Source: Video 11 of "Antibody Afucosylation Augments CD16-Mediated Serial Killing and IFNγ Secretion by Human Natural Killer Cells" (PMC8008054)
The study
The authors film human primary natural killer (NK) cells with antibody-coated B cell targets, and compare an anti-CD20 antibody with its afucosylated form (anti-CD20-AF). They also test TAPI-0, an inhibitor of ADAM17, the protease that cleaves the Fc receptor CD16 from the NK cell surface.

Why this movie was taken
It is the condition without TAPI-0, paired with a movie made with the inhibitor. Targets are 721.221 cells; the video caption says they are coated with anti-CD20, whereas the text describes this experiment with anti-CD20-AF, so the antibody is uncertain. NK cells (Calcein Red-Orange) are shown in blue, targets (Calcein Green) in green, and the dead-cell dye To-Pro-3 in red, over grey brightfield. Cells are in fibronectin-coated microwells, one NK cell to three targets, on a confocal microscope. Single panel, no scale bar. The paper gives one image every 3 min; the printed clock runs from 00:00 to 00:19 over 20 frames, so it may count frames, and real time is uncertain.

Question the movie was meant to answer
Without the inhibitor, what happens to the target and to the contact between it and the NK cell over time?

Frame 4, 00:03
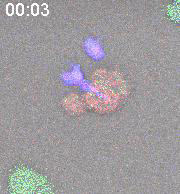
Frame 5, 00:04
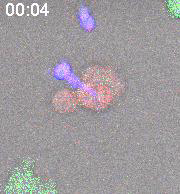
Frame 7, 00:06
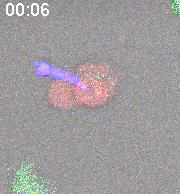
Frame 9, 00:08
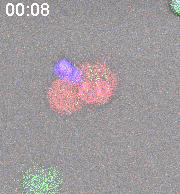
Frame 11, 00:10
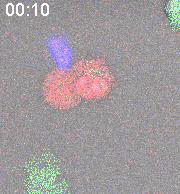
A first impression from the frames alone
The NK cell needs three stretch-and-recoil cycles to leave a dead target. Seen: the body moves off with a thin tether still over the target (frames 4-7), recoils to a compact oval (frames 8-9), lengthens again (frames 10-11), compacts (frames 12-13), pulls a third time (frame 14) and is separated by a visible gap in frame 15. The target already contains To-Pro-3 in frame 2. Established: ADAM17 clips CD16 after activation, and loss of CD16 is thought to help detachment. Inference: release is not a simple switch that follows target death. It may be a ratchet in which traction repeatedly tests a rear anchor until too few bonds remain. If so, cell motility would limit detachment as well as shedding.

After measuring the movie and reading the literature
Killer cell tugs once, slides, then leaves
In one filmed natural killer cell, leaving a dead target took about 39 minutes and included one clear stretch and spring-back while its contact moved onto a bleb of the corpse; the other two claimed cycles are not distinguishable from ordinary shape changes.

The decisive tests could not be run: cycles per cell in many wells with and without TAPI-0, a motor inhibitor, and images of force, adhesion or CD16. What follows rests on one cell, with single events in five other movies.

A natural killer cell that has killed must let go before it kills again. The first reader proposed three stretch-and-recoil cycles and a ratchet. One of the three is clear. The cell lengthens from 29 to 51 px with a tail over the target, then shortens to 32 px by frame 9 while its front moves back. Four thresholds and added noise do not remove this. Its visible area also rises and falls, so part of the stretch may be cell body coming into view. The later changes are 4 px steps, above noise but inside the 28-44 px of the few unattached cells in the movie. A gap opens in frame 15, as claimed.

The contact also moves, from the main body to the notch and, from frame 11, to the bleb. A fixed anchor losing bonds pull by pull does not fit; a cell sliding over a corpse does. Pulling and elastic recoil are inferred. The target turns in frames 13-14, which may favour real traction, but drift was not separated from it.

Elsewhere, the other untreated departure scored, in Video 5, had no stretch (27, 26, 26 px). Video 2 shows one elongation on a living target. In Video 12, labelled TAPI-0, a cell near a corpse swings between 28 and 54 px; contact was not measured, so this neither supports nor refutes a ratchet. An apparently free cell in Video 1 changes by about 10 px.

The paper prints this cell in Figure 5A as 3, 30 and 45 min, matching frames 1, 10 and 15. The clock therefore counts frames of 3 min. The figure skips the stretched frames, and its 'lyses at 30 min' is later than the dye entry in frame 2. Figure 5E already plots the delay before release.

The behaviour is known in kind. Films of activated NK cells in microwells defined an attachment phase, in which the cell stays stuck but visibly seeks to leave, for 110 min on average. What is left is one described stretch and spring-back on an antibody-coated target. My reading, at about 0.75, is an ordinary attachment phase with one clear failed departure. Whether motility limits release is untested here.

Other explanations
1) Three-cycle ratchet on a fixed rear anchor. For: the first recoil; the target complex rotates in frames 13-14, which may reflect pulling. Against: 1 of 3 cycles clear, the contact moves, and Video 5 releases without a stretch. Neutral: swings in Video 12 with inhibitor. Tests needed and not run: cycles per conjugate in many wells, myosin or Arp2/3 inhibition, force or adhesion imaging. About 0.05.
2) An extension over or into the target that was withdrawn, or cell body entering the plane, with no elastic load. For: streak over the target already in frame 2; the tail tip withdraws in frames 7-9; visible area rises 64% and falls again. Against: the front also moves back in frames 7-9. Overlaps with the main reading. About 0.17.
3) Threshold or noise artefact. Against: cycle 1 holds at four thresholds and under added noise. Less than 0.03 for cycle 1. Cycles 2-3 exceed noise, but not ordinary shape change.
4) CD16 shedding times the release. Not excluded and not tested: CD16 is not imaged. It is compatible with the readings above and is not part of the sum.

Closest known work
Nearest: PMC3945532 (opened by keyword): attachment phase, NK cell remains attached but visibly seeks to migrate away; mean 110 min in activated and 14 min in resting cells, 27% of activated cells lack it; targets occasionally dragged; NK cells scan the target surface. Same: microwells, migratory shape while stuck, delayed release. Differs: no antibody in the passages read. Left as new: only the description of one stretch and spring-back before release on an antibody-coated target, in one cell.
PMC6122987 (opened by keyword): CD16 shedding increases motility and helps detachment; NK cells on rituximab are elongated with long thin tails. No repeated pulls in the passages read.
PMC3480409 (opened by keyword): NK nanotubes, linked to NK-target separation; the tail here is thick cytoplasm.
PMC1828617 (opened by keyword): some NK cells stay attached after lysis.
PMC10431918 (not opened; search entry only): neutrophil uropod detachment.

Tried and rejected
Counting three cycles from length: only the first exceeds the free-cell range in this movie. Pooled free-cell lengths from Videos 1, 2 and 5 were not used as a threshold, because scale and segmentation differ, fragments of about 12 px were included, and Video 12 gave no isolated free cell. An upper NK cell in Video 1, apparently without a target, varies between 23 and 38 px; it is a different movie scale and only a rough control. Video 12 length in frames 7-11 is doubtful, because the segmented area nearly doubles (556→1103 px) and the cell bridges two targets. Conversion to micrometres was rejected: the bar marked 5 µm in Figure 5A is longer than the target, so probably mislabelled (inference). Red centroid as a traction measure was rejected because the complex and its neighbours shift between frames.

